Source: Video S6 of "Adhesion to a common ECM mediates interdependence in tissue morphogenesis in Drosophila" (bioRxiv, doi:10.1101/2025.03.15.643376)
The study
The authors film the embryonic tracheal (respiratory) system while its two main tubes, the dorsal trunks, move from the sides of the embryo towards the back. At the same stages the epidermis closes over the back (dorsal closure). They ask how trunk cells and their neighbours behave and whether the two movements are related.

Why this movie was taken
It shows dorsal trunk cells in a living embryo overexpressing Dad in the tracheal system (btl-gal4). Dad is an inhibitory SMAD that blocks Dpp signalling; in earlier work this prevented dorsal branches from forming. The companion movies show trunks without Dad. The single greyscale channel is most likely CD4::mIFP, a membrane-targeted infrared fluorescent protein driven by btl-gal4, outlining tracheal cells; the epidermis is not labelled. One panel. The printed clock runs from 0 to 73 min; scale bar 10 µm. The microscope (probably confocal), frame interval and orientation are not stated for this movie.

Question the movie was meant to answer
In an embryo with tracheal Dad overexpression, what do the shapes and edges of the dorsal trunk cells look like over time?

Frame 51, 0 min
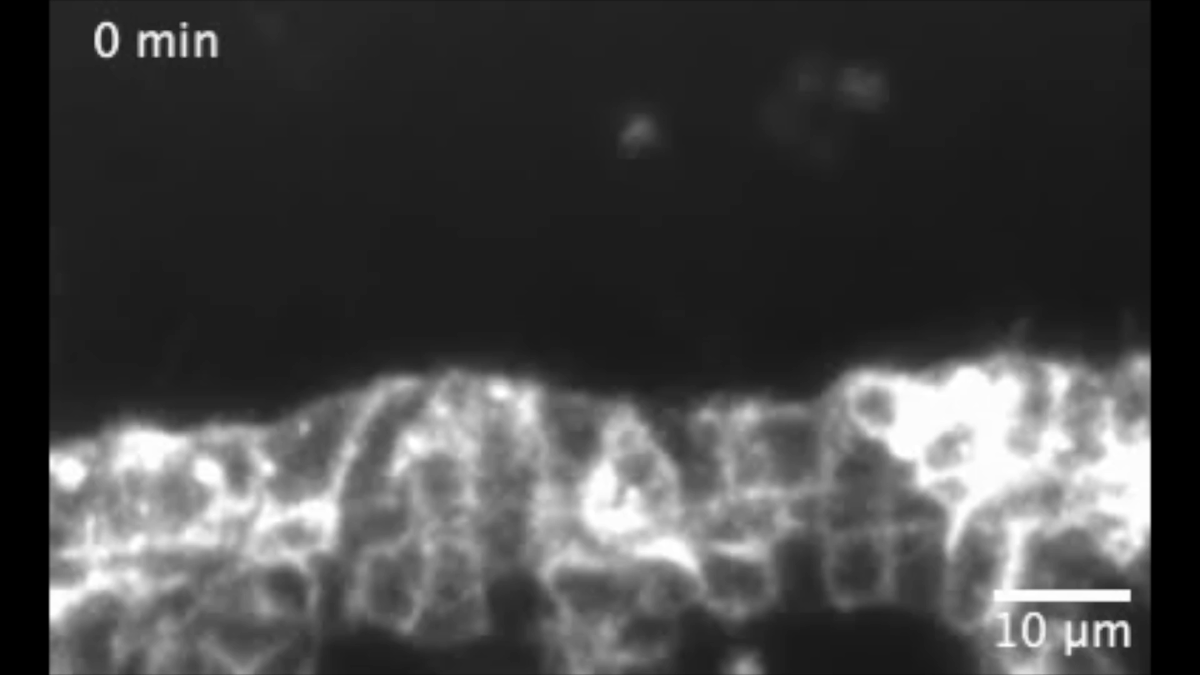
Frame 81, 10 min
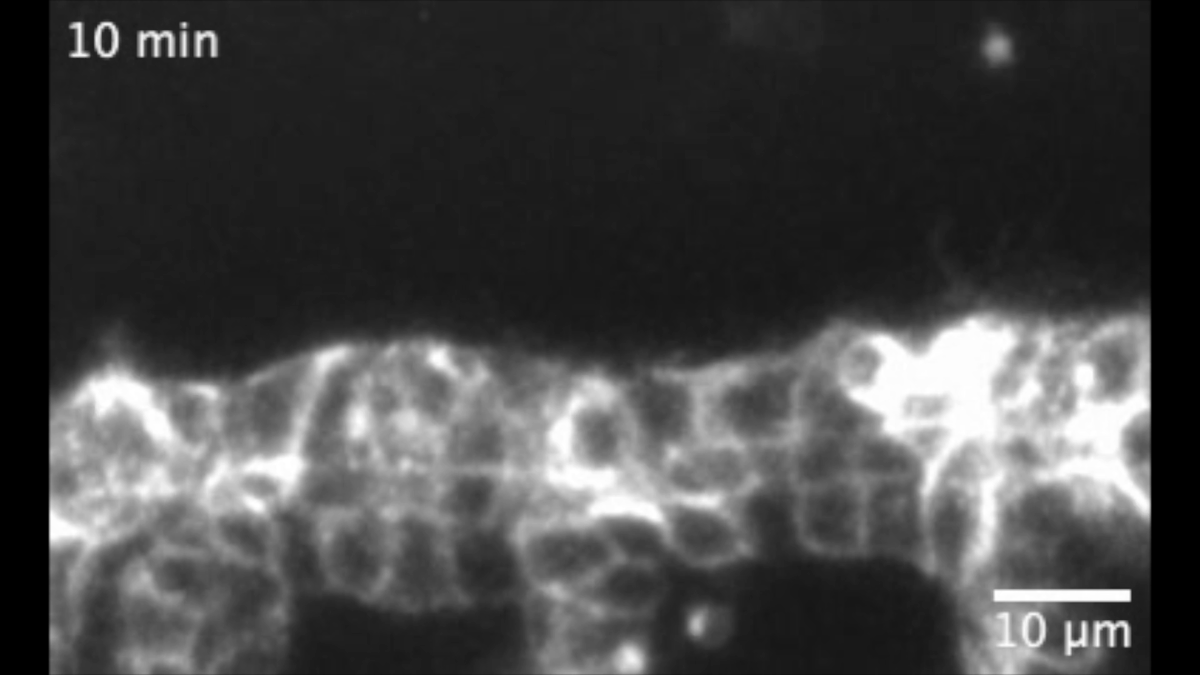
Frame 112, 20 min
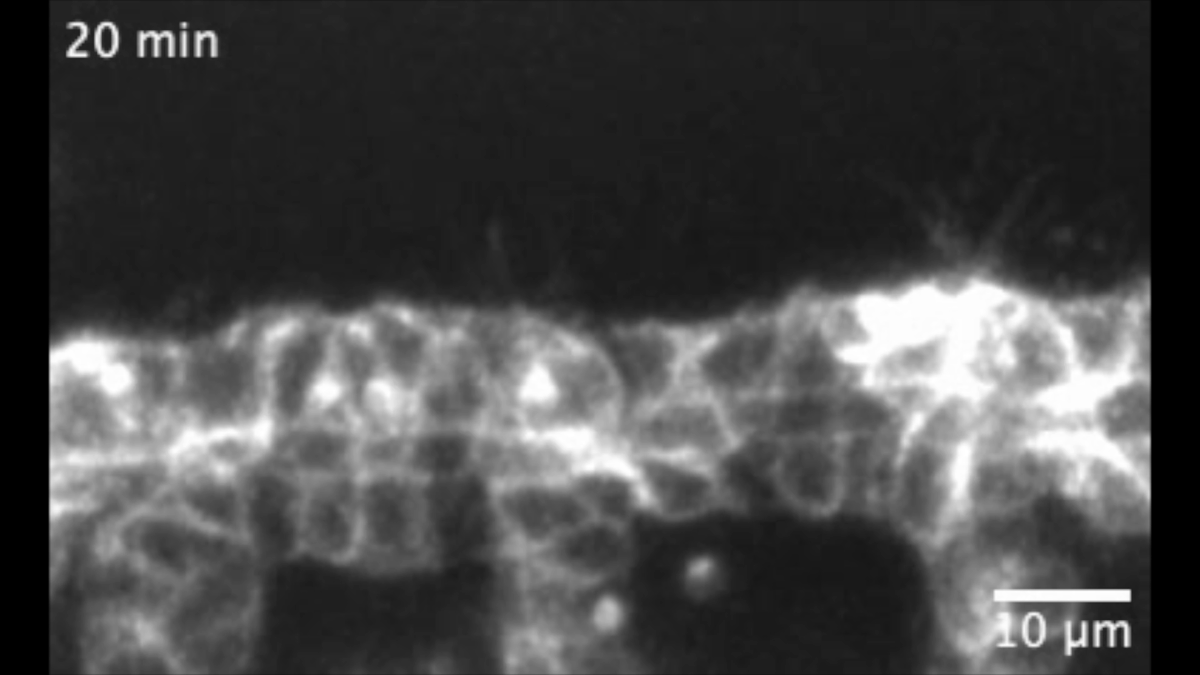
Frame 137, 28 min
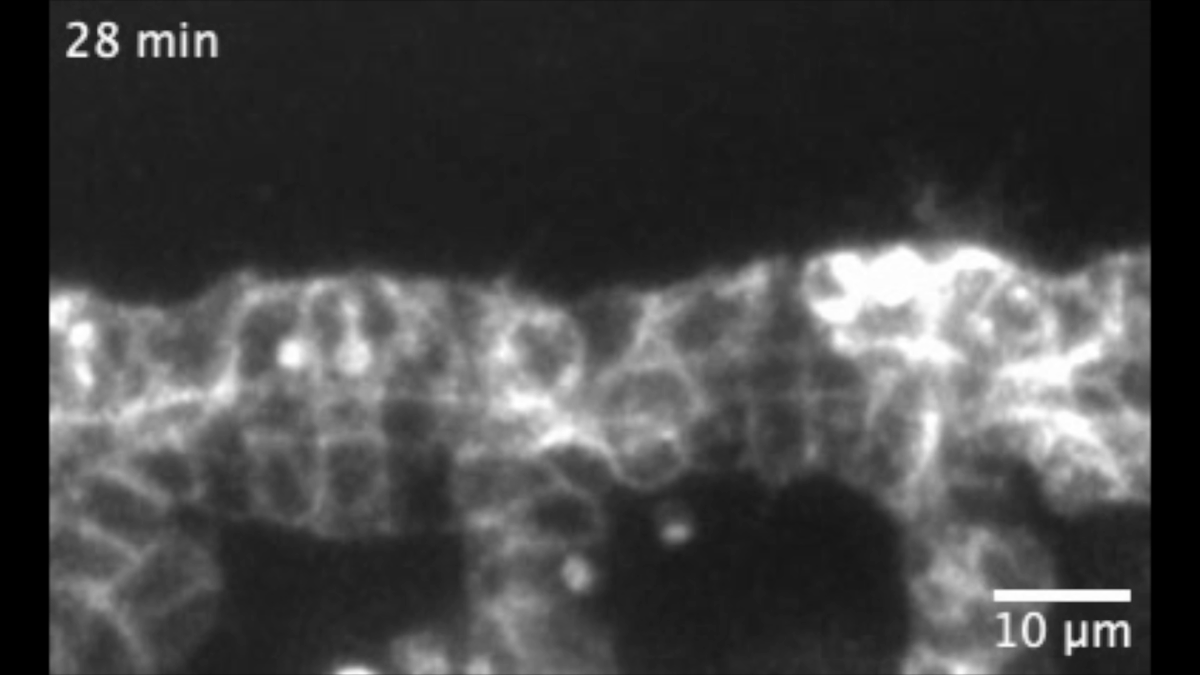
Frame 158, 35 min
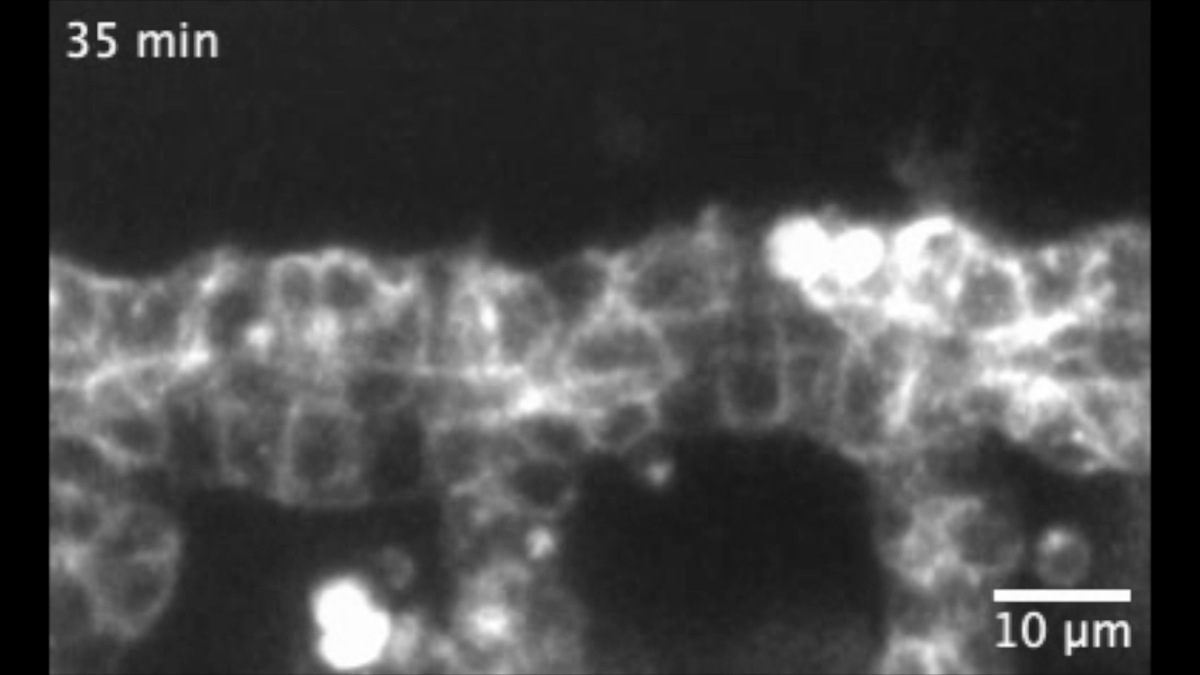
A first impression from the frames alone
Dad-expressing trunk cells keep protruding at two segmentally spaced sites although no dorsal branch forms. Seen: one site carries spikes, a fan, a forked projection and then single filopodia almost throughout. A second site protrudes repeatedly from about 16 min. They lie about 30-34 µm apart, like the connectives, and no cell body follows either one. Known: Dad blocks the Dpp response and prevents dorsal branches, while FGF can still drive tracheal filopodia. Inference: the protrusive identity of these trunk cells does not need Dpp response or a branch. It could be would-be branch cells still reading FGF, or trunk cells gripping a segmentally repeated neighbour such as tendon cells. Filopodia outlasting branch loss would make them candidates for coupling the trunk to surrounding tissue.

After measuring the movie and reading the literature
Airway trunk cells keep protruding without side branches
In one fly embryo whose main airway has lost its upper side branches, cells at two places about one segment apart still extend thin protrusions, which the authors already report and attribute to gripping the skin's muscle-anchor sites.

The dorsal trunk is the main airway of the fly embryo. Dorsal branches normally grow from it; Dad, which blocks the Dpp response, removes them. Do trunk cells without branches still protrude at regular places, and why?

What could not be tested comes first. This is one embryo, with no tendon, FGF, Dpp-response or depth readout, so the cause of the protrusions is open in this movie. The only other Dad movie, in S2, is too coarse to show filopodia.

The protrusions are real. Among 74 distinct time points, a thin-ridge detector at a strict threshold finds the bright site A in 67 and a second site about 33 um away in 18. Places outside the drift range of these two sites give 0 to 4 of 74, or 4 of 11 for a faint early place at the left edge. At a looser threshold A is positive in 74 and B in 32, with B almost silent before 13 min. Brightened crops show filaments, fans and forks, with no cell body following. 'Keep protruding' is therefore right for A; B is intermittent.

Some results count against a clean two-site pattern. The looser threshold gives 11 to 14 hits at two mid-segment places. One shows no filament in crops, which sets the false-positive level; the other shows a small spike around 44-53 min. Connectives, measured after 45 min, are 34-36 um apart, slightly more than the two sites.

Similar protrusions occur without Dad, beside intact branches. In a different Dad embryo, four Talin stripes marking muscle attachments cross the trunk 31-37 um apart, each about 2-7 um from a connective. This fits tendon contact. Yet branch base, connective and stripe nearly coincide, so position cannot exclude leftover branch identity. Electron microscopy and laser cuts in the paper favour tendon contact, but the cuts shown were not in Dad embryos. Branch loss is only a proxy for loss of the Dpp response.

The paper already says it: protruding cells 'are still present in conditions of Dad over-expression, where dorsal branches are not formed', citing this movie, and Figure 3D marks them with arrowheads. It proposes coupling to tendon cells, draws it in Figure 8, and argues against tendon-derived FGF. The published version, PMC13260368, repeats this. What is left as new is a count of spacing and persistence in one embryo. The first reader saw correctly, but this is what the movie was published to show.

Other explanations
1. Would-be dorsal-branch cells still reading Branchless/FGF: fits position and the bright cluster at A. Against: trunks without Dad protrude beside formed branches; the authors argue against tendon-derived FGF because trunk cells lack SRF/ERK hallmarks, citing earlier work not done in Dad. Untested here. About 20%, may coexist.
2. Other btl-positive cells above the trunk, or a short hidden branch: filaments rise from the outline and move with the trunk and no cell body appears in 73 min, but depth is unknown. About 5%.
3. Incomplete Dad action at these sites: no readout; absence of branches argues against it. About 3%.
4. Artefact (debris, outline notches, halo of a saturated group): debris was masked; notch streaks in the first map disappeared with a smoothed outline while A and B stayed; at the strict threshold B still stands out. About 2%.

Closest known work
PMC13260368 (opened): the EMBO Reports version of the source preprint. Same observation, movie (EV6), Fig. 3D, tendon interpretation and FGF discussion. It drops 'near the base of each dorsal branch' from the Results sentence but says in the Discussion that protruding cells are frequently directly in front of dorsal branches. Left as new here: only a count of spacing and persistence in one embryo.
PMC6127725 (search abstract only): muscle filopodia during tendon attachment are suppressed by integrin signalling; same partner tissue, different cells.
Cited in the paper, not opened: Dorfman 2002, Buti 2014, Ribeiro 2004, Gervais and Casanova 2011. Searches 20-22, 28, 29, 36 gave no other paper on trunk filopodia under Dad.

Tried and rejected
First protrusion map: two strong extra streaks were notches in the trunk outline; outline smoothed. Script failure at a check, rerun at 23. Phase-correlation drift not used; site A is the reference, so its position is 0 by construction. Connectives before about 45 min not measurable. A segmental third site and a mid-segment site were considered: the first rests on 11 usable early time points; the second fell to the false-positive level when the whole profile and three thresholds were checked. My earlier list of flanking windows left out -48 to -50 um, which scored 11/74; it is now included.

